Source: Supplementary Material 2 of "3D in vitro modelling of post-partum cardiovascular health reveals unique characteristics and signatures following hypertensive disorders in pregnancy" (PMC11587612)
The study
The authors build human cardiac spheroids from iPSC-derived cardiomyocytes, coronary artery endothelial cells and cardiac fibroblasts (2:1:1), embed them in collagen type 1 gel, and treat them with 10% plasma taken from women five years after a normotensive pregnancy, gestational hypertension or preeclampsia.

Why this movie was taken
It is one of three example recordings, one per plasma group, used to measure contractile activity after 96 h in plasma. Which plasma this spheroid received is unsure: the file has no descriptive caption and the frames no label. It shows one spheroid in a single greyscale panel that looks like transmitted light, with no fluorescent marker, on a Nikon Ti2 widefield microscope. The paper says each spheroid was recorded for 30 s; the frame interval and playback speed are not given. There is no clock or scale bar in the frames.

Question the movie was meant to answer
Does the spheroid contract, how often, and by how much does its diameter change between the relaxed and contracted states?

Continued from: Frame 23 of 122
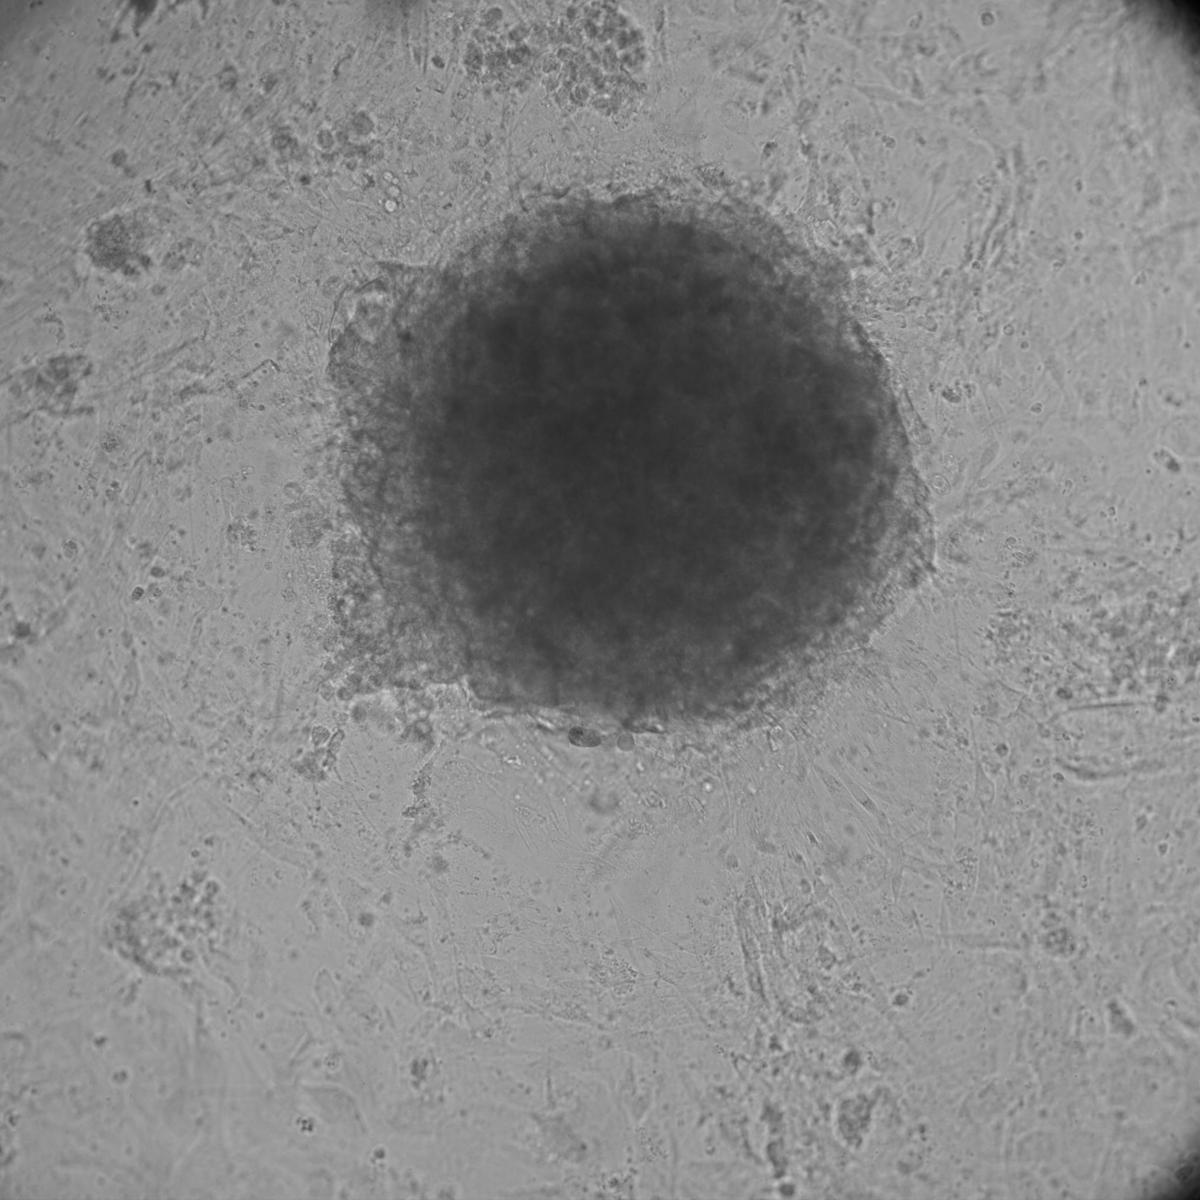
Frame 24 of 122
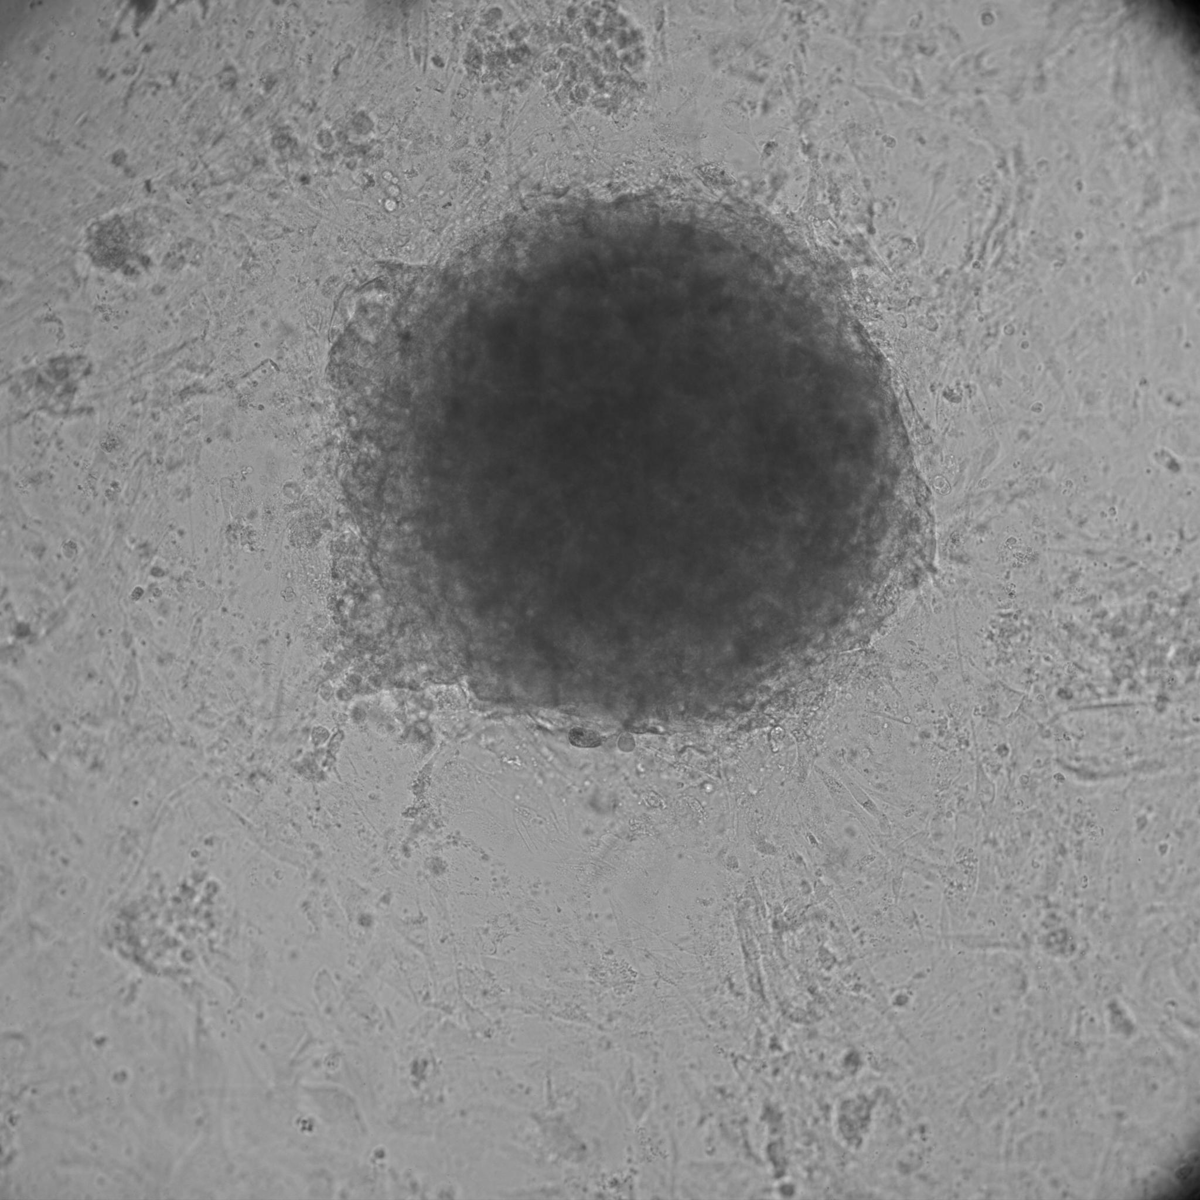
The cardiomyocytes have nearly completed relaxation from the third beat, and the spheroid is back at or very near its diastolic size. Its borders move outward by only about 0.3% of the diameter after frame 23, and the cells and matrix beside the flank away from the loose rim are now sharp, as are the elongated cells in the gel beyond it. Most of the recoil therefore fell between frames 22 and 23, followed by a small, slower tail.

That tail is shared all round. In both this beat and the first, every side has regained nearly the same share of its shortening at this stage, so the flank away from the loose rim recovers more distance without lagging. Larger excursion alone explains its streaks at frame 23; later calcium clearance or slower gel recoil there is not needed.

Frame 24 matches frame 7, 17 frames earlier, so contraction and relaxation keep the same timing two beats on. The regained outline suggests no diastolic tension is building up, though small changes would be missed.

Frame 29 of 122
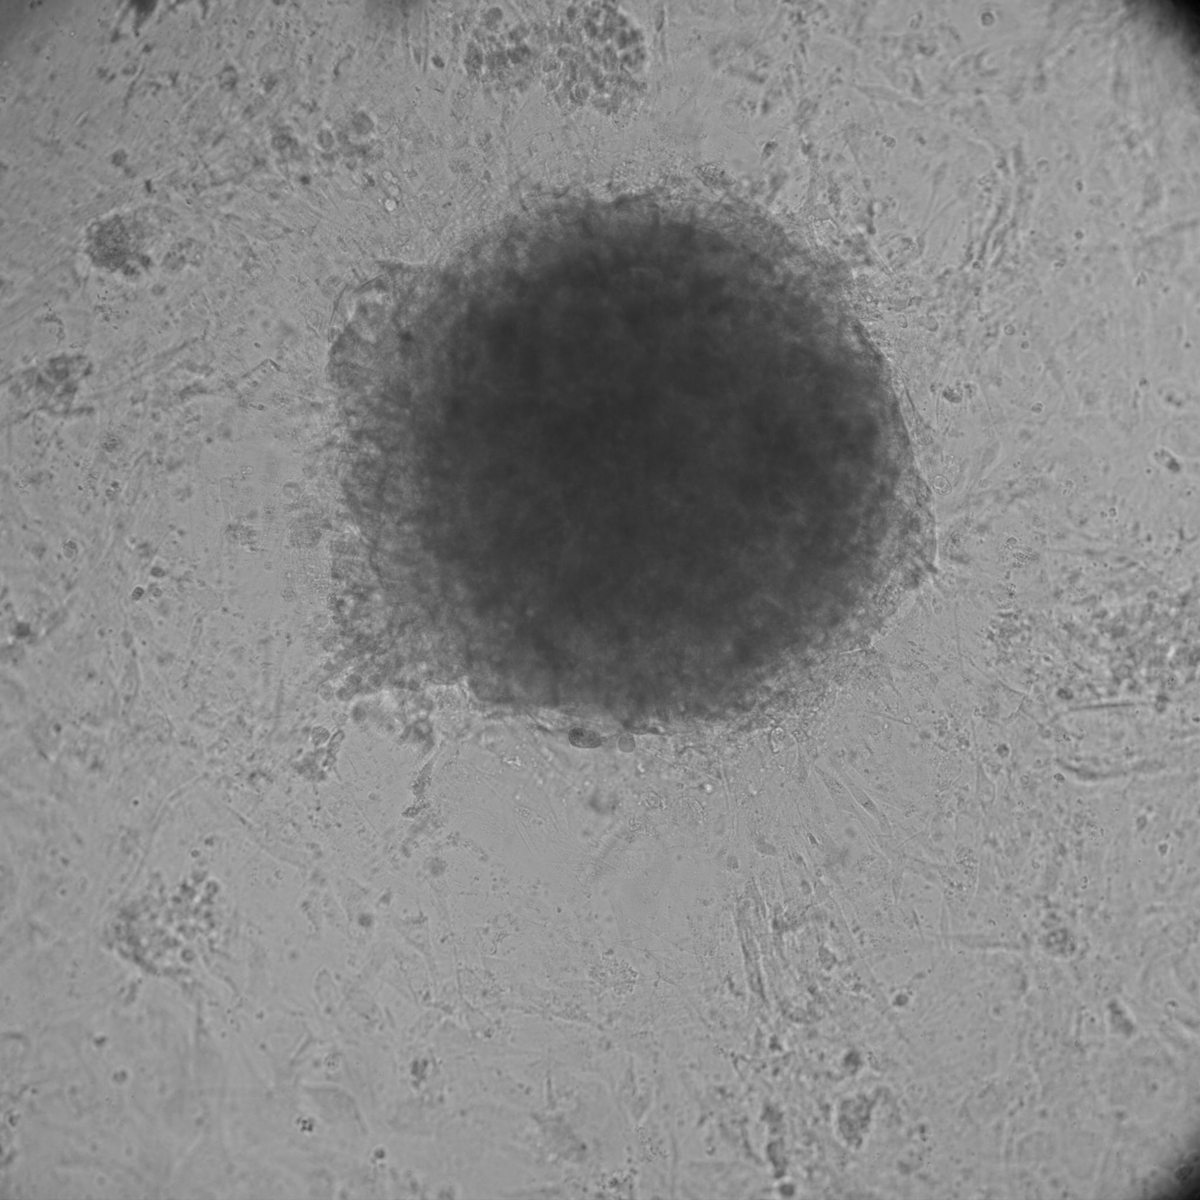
The cardiomyocytes have probably just begun a fourth beat after another true diastole. The spheroid's borders and rim cells look still from frame 24 through frame 28, apart from an outward creep under 0.2% of the diameter. In frame 29 cells of the loose rim smear into radial streaks, as do cells and matrix just beyond it, while the outline has hardly moved inward.

The whole rim has lost some sharpness, including the lower border, but the flank away from the loose rim least, although it makes the larger excursion. The onsets in frames 4 and 21 show the same small difference, so the loose side probably starts first. The lead is only a small fraction of one exposure. Excitation may start nearer that side and spread through gap junctions; easier early movement of looser tissue could look the same.

Onset falls 8 frames after frame 21, and the three intervals since frame 4 average about 8.3 frames. If 122 frames span 30 s, that is still about 29 beats per minute, so the rhythm remains nearly steady.

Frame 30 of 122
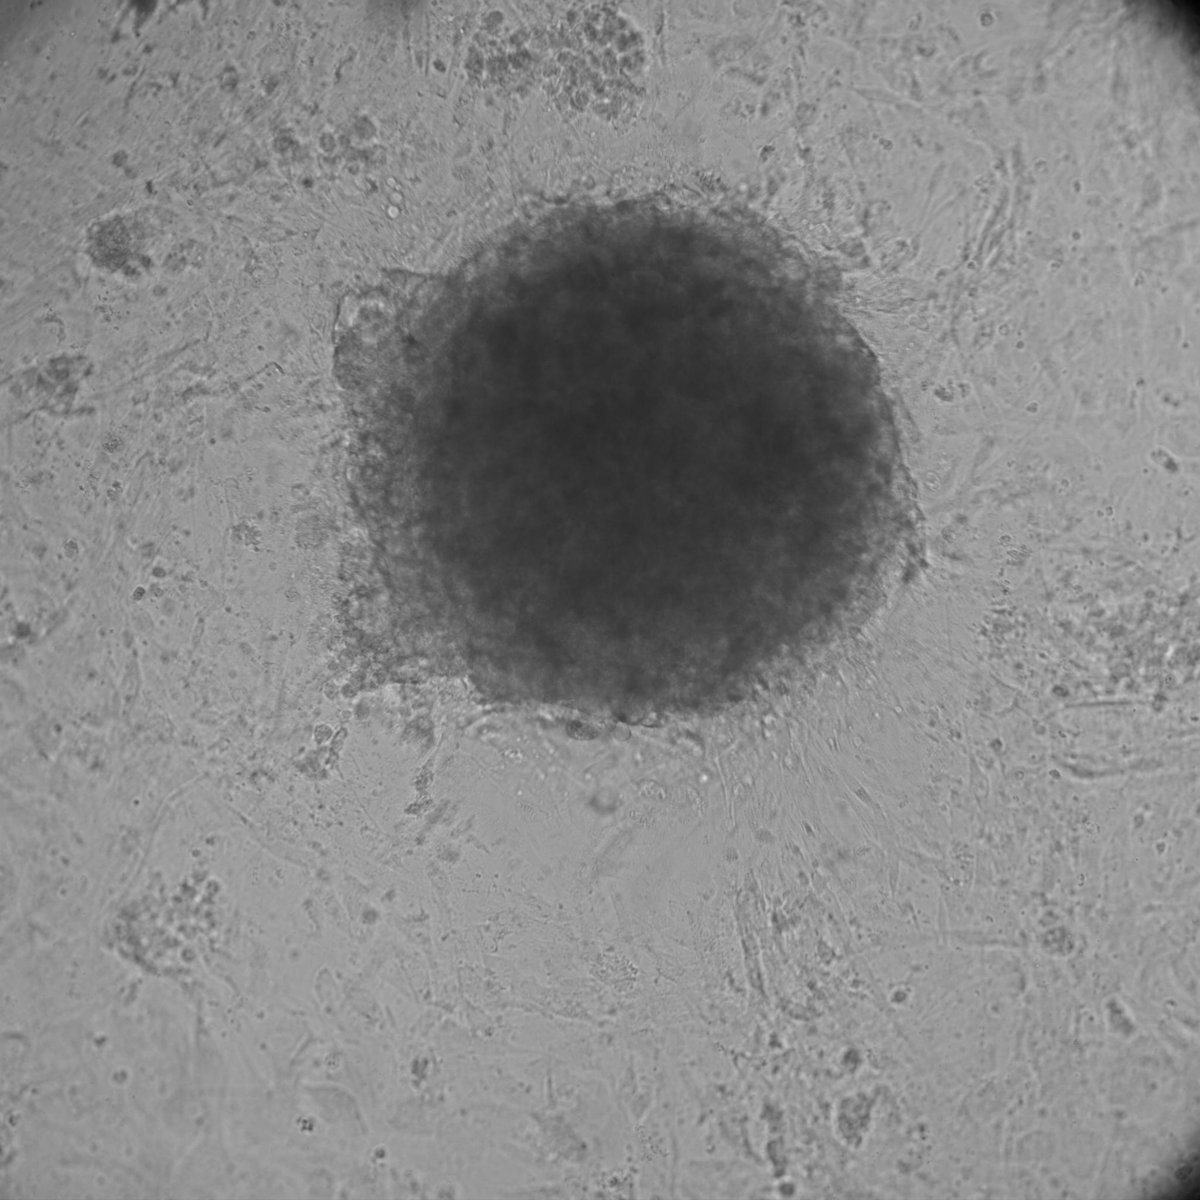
The cardiomyocytes have carried the fourth beat into systole, confirming that frame 29 caught its onset. Both flanks and the lower border move inward, narrowing the spheroid by roughly 3%, close to the earlier beats, so contraction shows no clear weakening. The small oval cell under the lower border is pulled in with it.

Cells of the loose flank, streaked a frame ago, are now fairly sharp, while the opposite flank and the adjoining lower border are more streaked. Those regions were already blurred in frame 29, nearly as much as the loose flank, so motion has not passed from one side to the other. The opposite flank is simply being displaced farther and so blurs more within the exposure. The small lead of the loose side seen at onset is too short for this frame to test.

Beyond the flank away from the loose rim, isolated cells nearly half a spheroid diameter away shift slightly inward, while distant clusters elsewhere stay put. Collagen probably carries the pull that far.

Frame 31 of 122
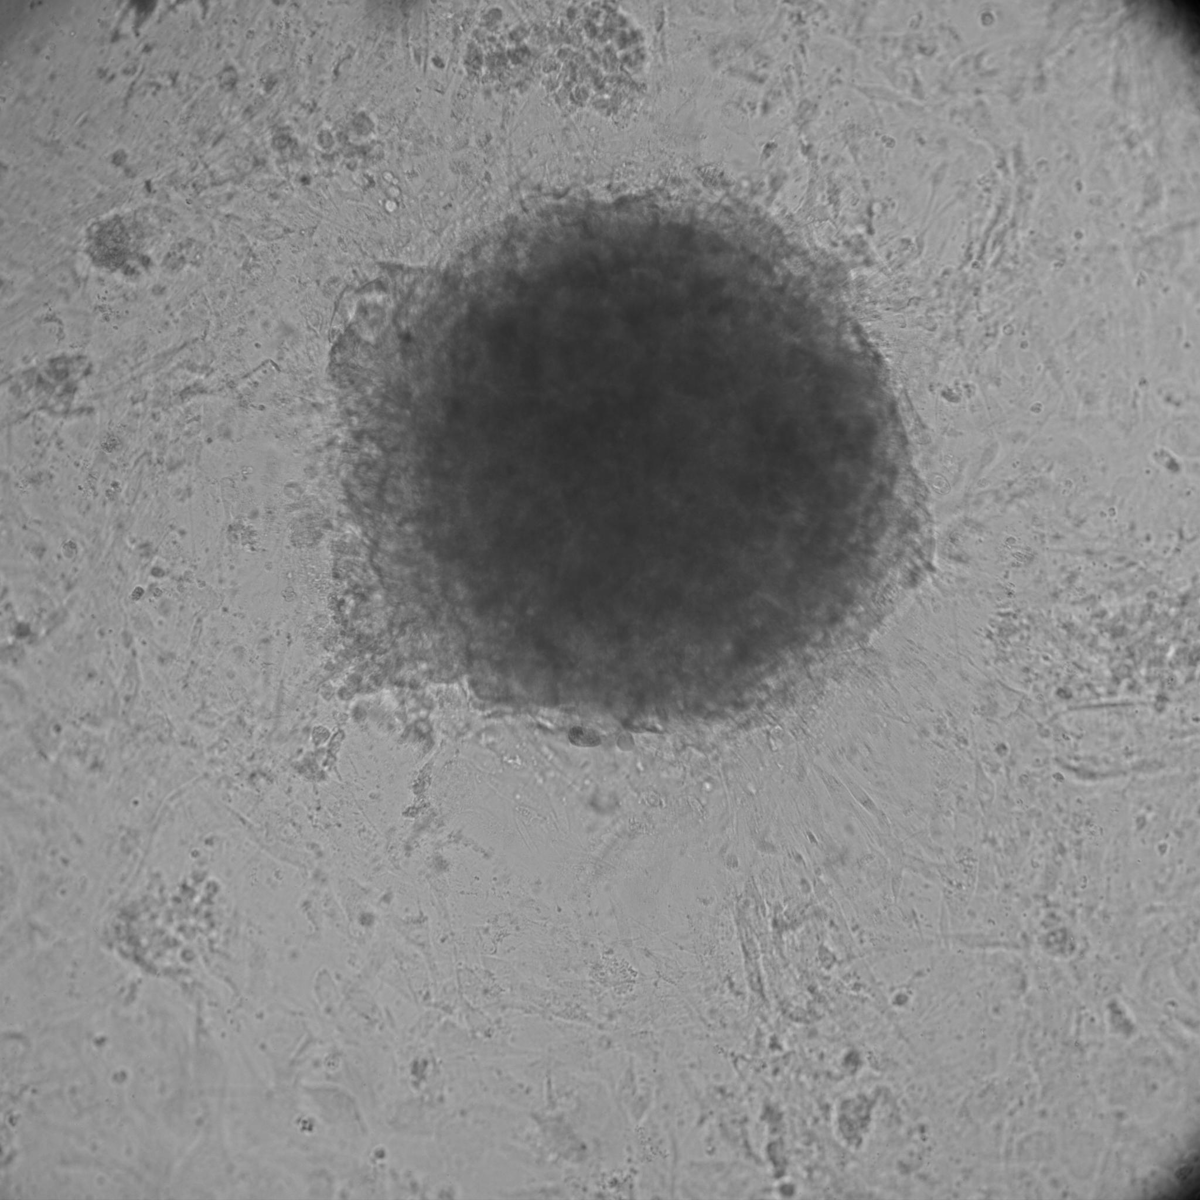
The cardiomyocytes are relaxing from the fourth beat, and the spheroid re-lengthens. Both flanks and the upper and lower borders move outward together, widening the mass by roughly 2% and cancelling most of the shortening at frame 30. Calcium is presumably being cleared and cross-bridges released, letting strained tissue and collagen push the borders back.

The oval cell under the lower border returns outward, as do the isolated cells well beyond the flank away from the loose rim, while distant clusters stay put. Their reversal supports the idea that collagen carries each pull far into the gel and then recoils elastically.

That flank again travels farther, between one and a half and two times as far as the loose one, and streaks persist along its length and in the gel beside it. About a quarter of the shortening is left on every side, so all parts of the tissue are relaxing in step and the extra streaking reflects larger excursion. A motionless frame is still needed to confirm diastole.

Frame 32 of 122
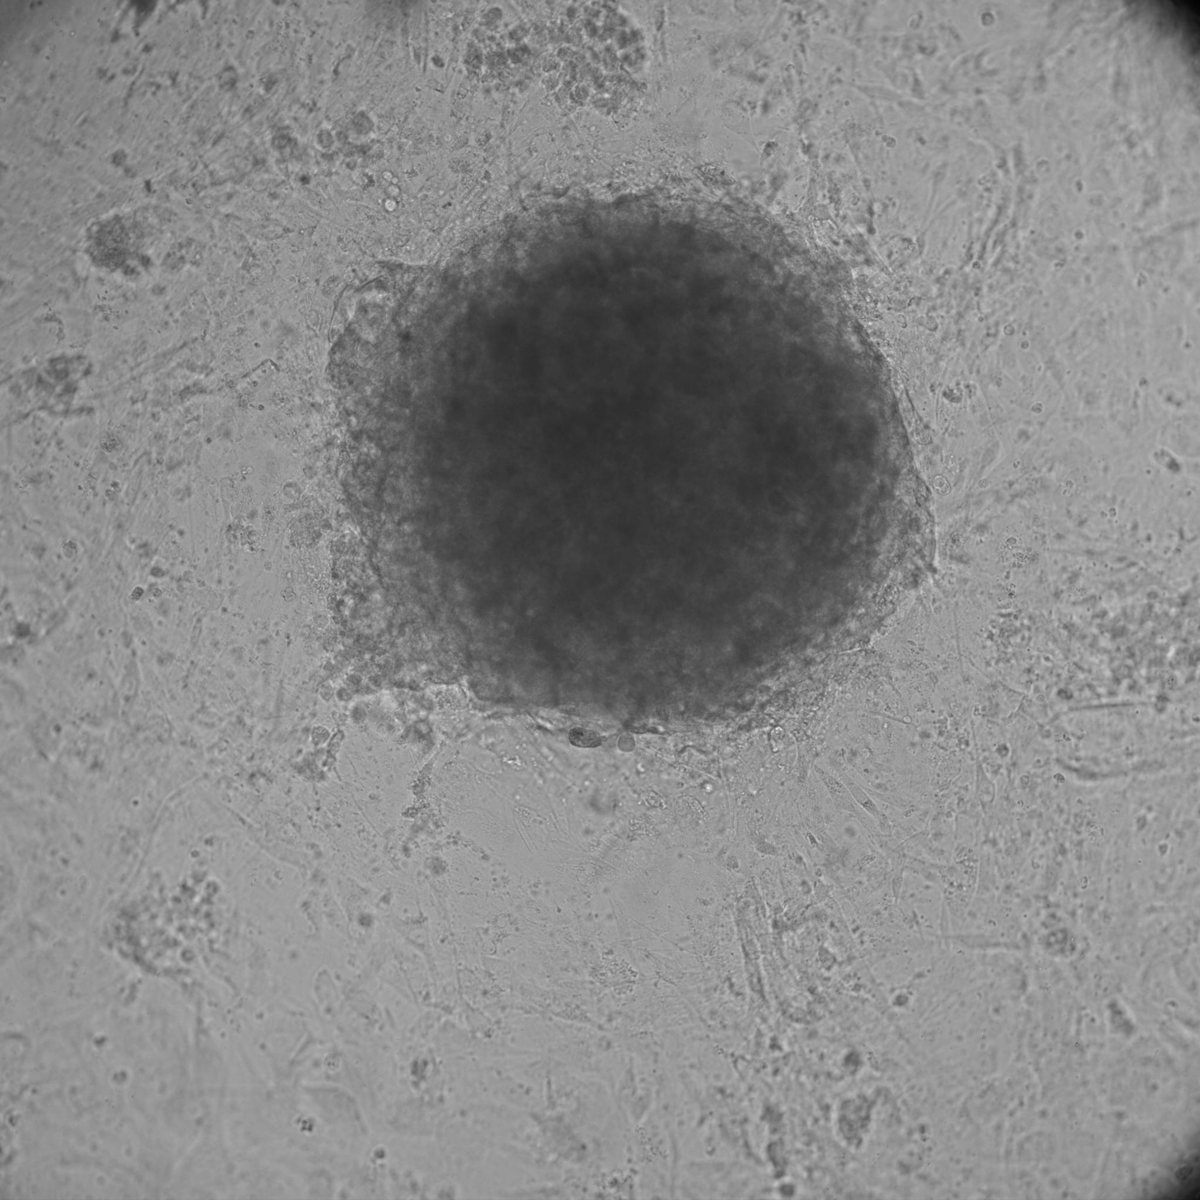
The cardiomyocytes have probably finished relaxing from the fourth beat, leaving the spheroid at or very near its diastolic size. Its borders shift outward by well under 1% of the diameter, somewhat more on the flank away from the loose rim, and the oval cell under the lower border follows slightly. Most re-lengthening was therefore over by frame 31, leaving a small tail as the last cross-bridges presumably detach and the gel recoils.

Cells of that flank and the gel beside it, including small rounded cells along its lower part, are now sharp. All sides have regained about 94% of their shortening, as they had one frame after the main recoil in the first and third beats. The flank that moves farthest therefore does not settle later than the rest, which argues against slower calcium clearance or slower gel recoil on that side.

From onset to rest, this beat matches frames 21–24, so relaxation shows no sign of slowing.

